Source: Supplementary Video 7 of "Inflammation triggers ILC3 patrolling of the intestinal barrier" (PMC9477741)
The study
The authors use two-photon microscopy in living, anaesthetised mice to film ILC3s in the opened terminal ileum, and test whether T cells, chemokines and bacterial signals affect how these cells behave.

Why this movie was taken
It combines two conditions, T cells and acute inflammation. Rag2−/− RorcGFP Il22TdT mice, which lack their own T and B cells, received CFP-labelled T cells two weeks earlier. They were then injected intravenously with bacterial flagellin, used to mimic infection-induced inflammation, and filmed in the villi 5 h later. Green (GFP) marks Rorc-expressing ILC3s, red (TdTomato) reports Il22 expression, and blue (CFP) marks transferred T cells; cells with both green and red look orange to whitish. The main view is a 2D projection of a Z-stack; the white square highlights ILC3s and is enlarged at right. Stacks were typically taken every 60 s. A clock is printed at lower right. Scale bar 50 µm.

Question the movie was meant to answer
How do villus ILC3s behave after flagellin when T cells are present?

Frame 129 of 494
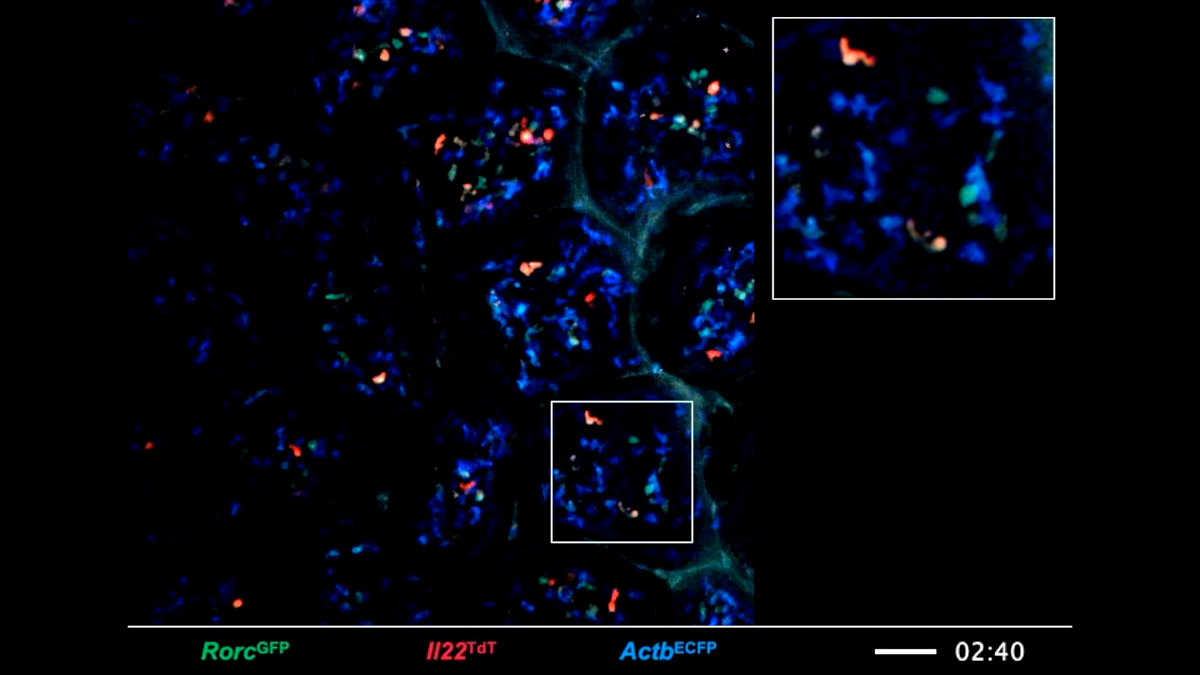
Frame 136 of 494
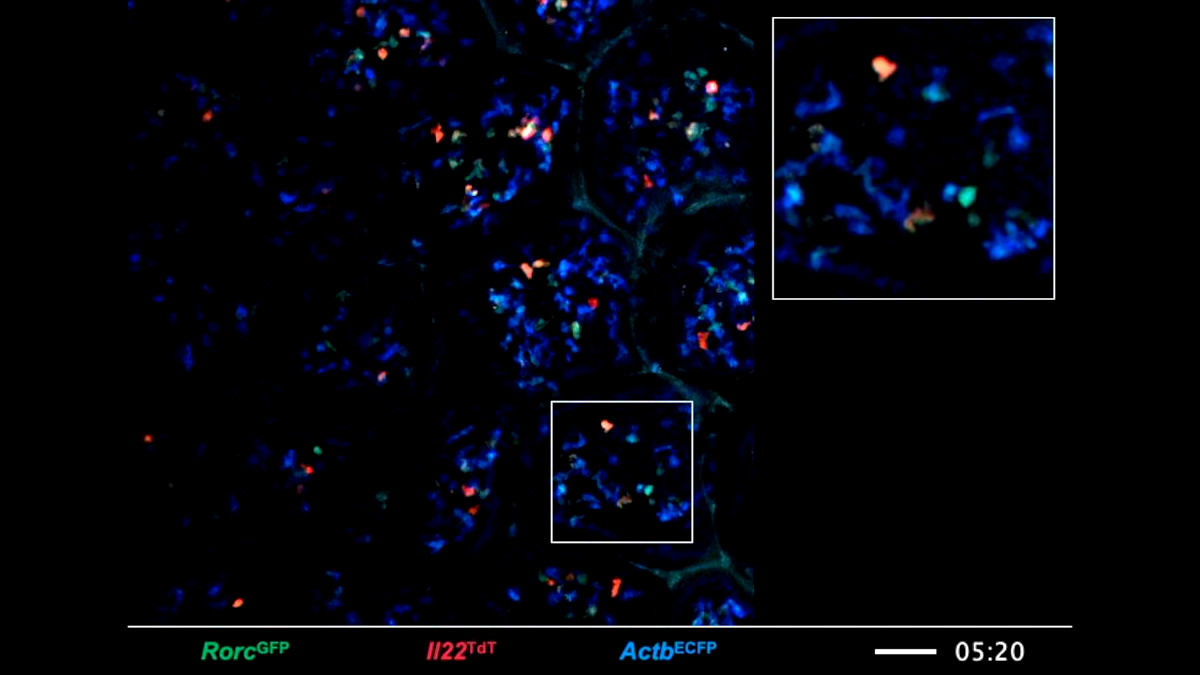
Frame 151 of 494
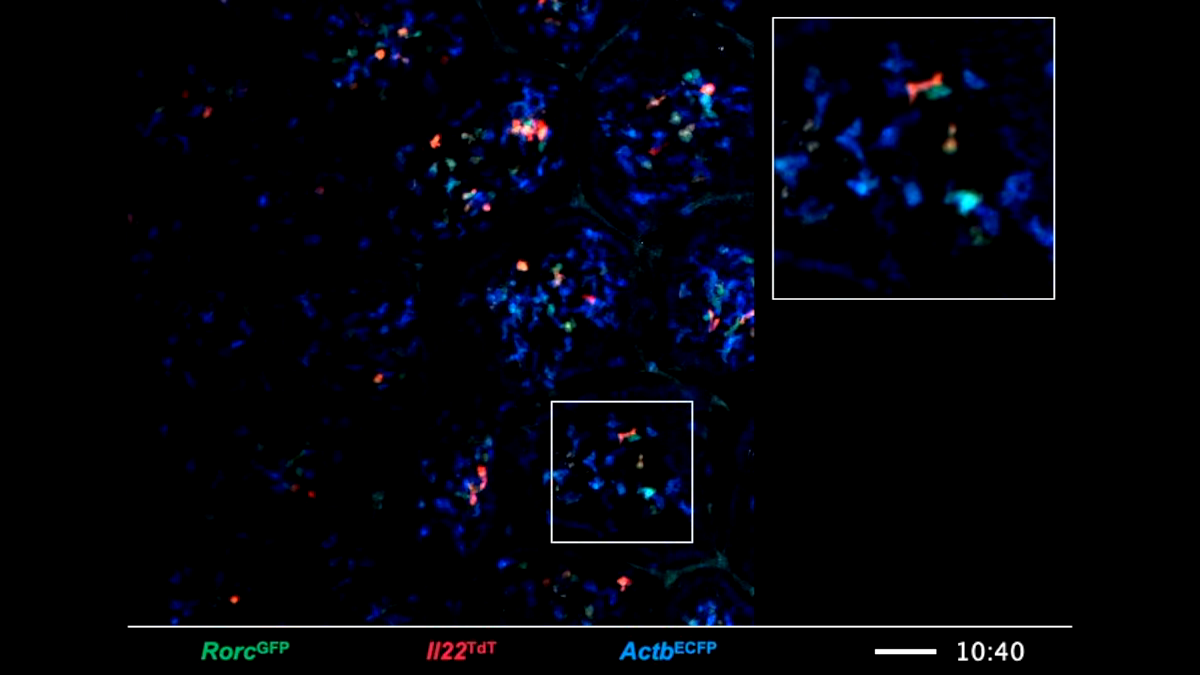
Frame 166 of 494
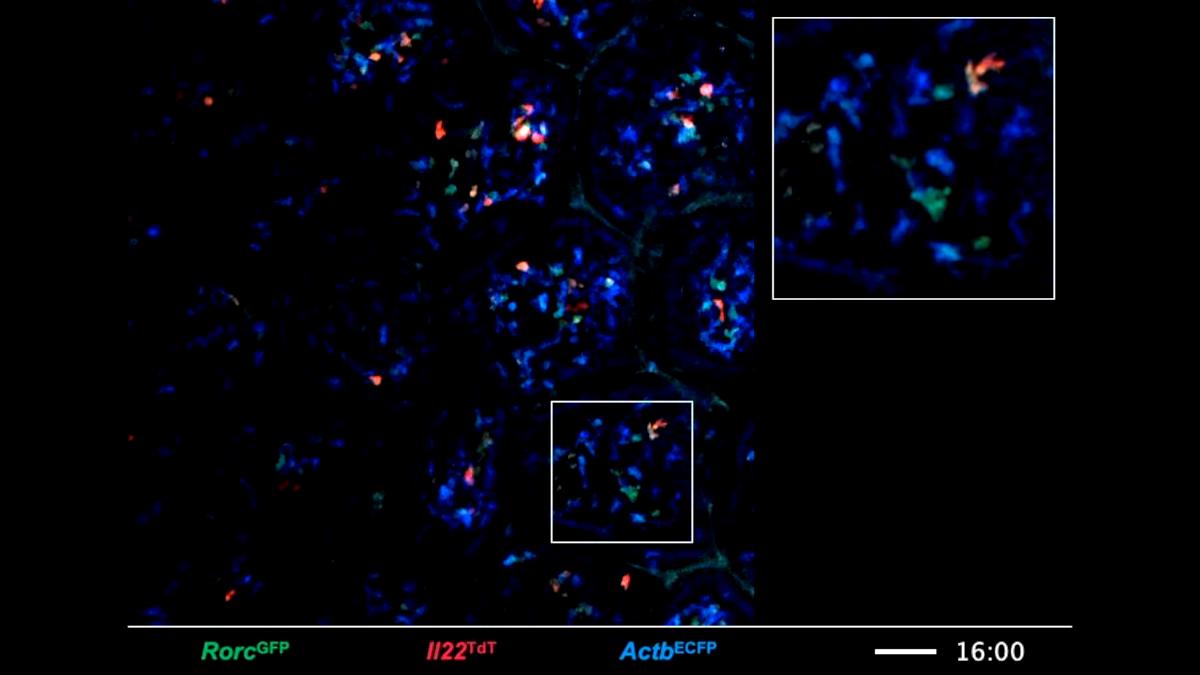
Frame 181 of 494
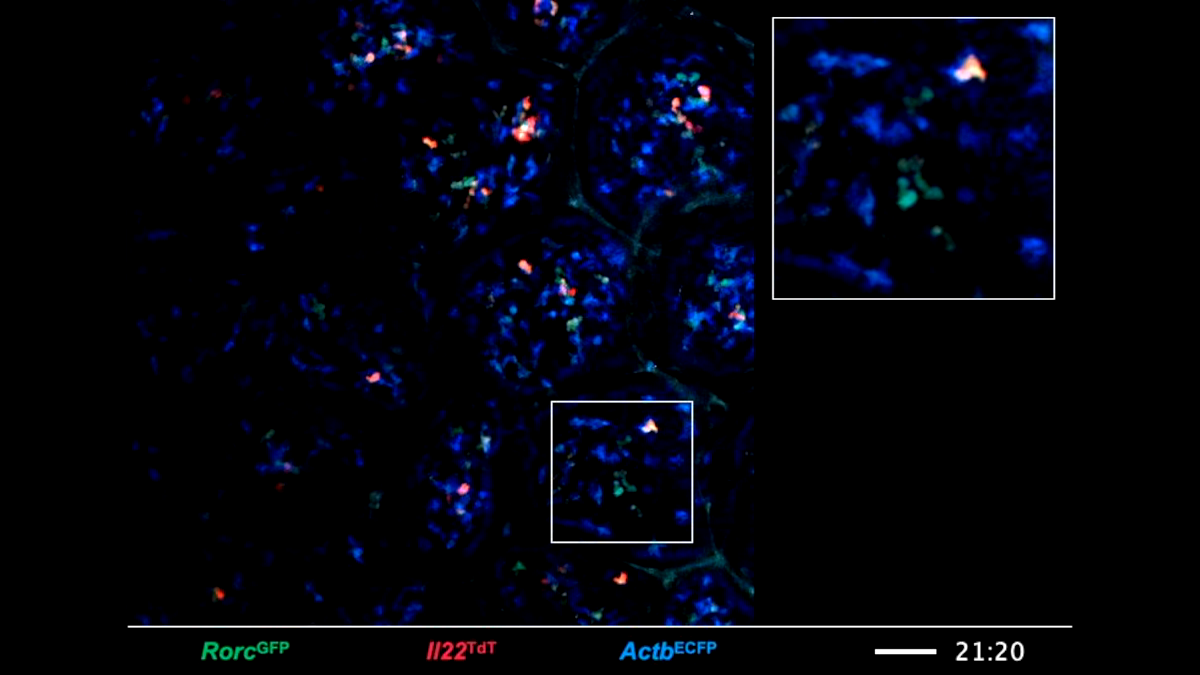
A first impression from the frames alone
A stationary multi-channel object, possibly an autofluorescent phagocyte, is revisited by T cells and later kept company by a GFP-only ILC3. Seen: a small grey, speckled structure keeps nearly the same place all hour while most cells around it move, and it often looks like a curl with a dark centre. CFP-labelled T cells lie against or over it early (05:20-09:20), near 25:20, and at 32:00-34:40. A T cell ring forms at this spot at 52:00. The probable brightest GFP-only ILC3 arrives by 50:40 and is beside it or within about a cell length in most later frames. Known: intestinal macrophages are often sessile and autofluorescent in several channels, sense bacterial signals, and can supply IL-23 and IL-1beta to ILC3s. Inference: this may be an unlabelled myeloid hub where T cells and ILC3s meet after flagellin. The notes explained the ring by a possible vessel and then dropped that idea; they never mention this object.

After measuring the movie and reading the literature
Glowing background cell, not shown to attract visitors
A small grey object that stays put in one gut villus looks like a naturally glowing resident cell, of the kind the authors label "background", and immune cells visit it somewhat more than an average spot but not more than many other spots in the same villus.

What cannot be tested comes first: there is no myeloid marker, no Z information and only one object, so neither its identity nor attraction to it can be established from this movie.

The first reader saw something real. A faint grey curl lies near the left margin of the enlarged villus in 50 of 50 volumes, moving a few micrometres in an hour. Its granules coincide in all three channels and surround a hole the size of a nucleus. T cells and ILC3s are strongly coloured by comparison. An unlabelled, autofluorescent cell fits best; debris is possible.

The visits are real as projected overlaps. T cells lie over it at about the stated times and ring it at 52:00, and one GFP-only ILC3 stays near it from 50:40. Are they special? T-cell occupancy is 19% against a median of 15%, the 83rd percentile of positions in the villus, or the 75th edge-matched; the share of volumes touched is at the 91st. The 52:00 event is at the 81st-91st percentile of each position's own largest event. The ILC3 was within 10 µm in 6 of 28 located volumes, but in 13 of 28 near a point 36 µm away that has no such object. Against this reading, the ILC3 values are at the 80th-94th percentile, and 86th-97th edge-matched. All measures therefore lean above average, none singles out the object, and one track cannot decide. A hub is not supported; mild preference is not excluded.

Other movies make the object ordinary. Video 1 shows many stationary-looking crescents and rings in villus cores without flagellin, labelled "Background". Granular grey or pink spots also occur in Videos 4, 6 and 12, though without clear rings. In Video 1, CFP+ cell occupancy falls toward persistent background objects, partly through masking.

The paper accounts for the class: Methods name a 624/40 background detector, and Fig. 1a shows such cells. Fig. 3a, top row of T cells plus flagellin, appears to show this villus and this ILC3, arrowed at the ring at 53 min, as an example of patrolling; the object is unmarked. T-cell motility is reported unchanged by flagellin. Extended Data Fig. 1 adds nothing on dwell.

Non-migratory CX3CR1+ cells in villi are known, so a resident macrophage is the likely identity, by inference. Conclusion: observation confirmed, identity plausible, hub unsupported, interest low.

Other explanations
1. Hub that attracts T cells and ILC3s after flagellin, ~7%. For: all measures above median, up to the 97th percentile edge-matched for the ILC3; ring at 52:00; ILC3 nearby to the end. Against: n=1; same ILC3 lingered longer elsewhere; Video 1 shows CFP occupancy falling toward persistent background objects (2.7% at 0.5-2 px, 7.5% at 11-18 px), though masking biases the nearest bins down. Flagellin dependence untested.
2. Acellular debris or luminal matter, ~10%. For: granular, immobile; Z unavailable. Against: steady curl round a nucleus-sized hole, within the villus outline.
3. Eosinophil or other autofluorescent granulocyte, ~10-15% as an alternative identity. Against: barely moves for an hour. Not separable here.
4. Imaging artefact, <2%. Against: creeps, changes shape, visible in main view and inset.
5. Vessel in section, ~3%. For: Extended Data Fig. 1b shows magenta vessel signal in villi after Evans blue. Against: granules, no tubular outline; no Evans blue stated for this movie.

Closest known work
PMC9477741 (source, opened): same object class as "Background" and apparently the same ILC3 track; no hub claim.
Nearest outside paper opened: PMC5983677 (passages), intravital two-photon imaging of small-intestinal villi, with non-migratory CX3CR1-GFP+ cells that extend and retract protrusions, and endogenous NAD(P)H fluorescence. Differs: reporter-labelled, no ILC3 or T-cell dwell.
PMC7067862 (opened, passages): CX3CR1+ macrophages described as sessile and perivascular. Differs likewise.
Not opened, abstracts only: PMC9619110 (autofluorescent phagocytic macrophages in skin); PMC4536571 and PMC4382688 (mononuclear phagocytes and ILC/IL-22 in infection); PMC10770806 (flagellin-induced IL-23+ cDC2s confined to gut lymphoid tissue).
Left as new: only an untested suggestion of mild preference at one object.

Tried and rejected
Pooling other grey objects in Video 7: the temporal-median search mostly returned labelled cells and villus-surface signal, so n stays 1. Mask persistence in Video 1 did not separate background from CFP cells (0.33 v 0.37 at lag 20, and 0.23 v 0.31 at lag 30), against a simple claim of stationarity; Z and XY motion may explain it, and stationarity there rests on the images. Counts of persistent achromatic spots (9-133 per movie) mix double-labelled cells with background; not used. Automatic tracking of the GFP-only cell has gaps (e.g. 294) and ambiguous links (204-208, 268-275); these were linked by hand. Withdrawn from my first draft: a claim of about 11 paused volumes (it is 8, frames 223-249), and omission of the edge-matched ILC3 percentiles.

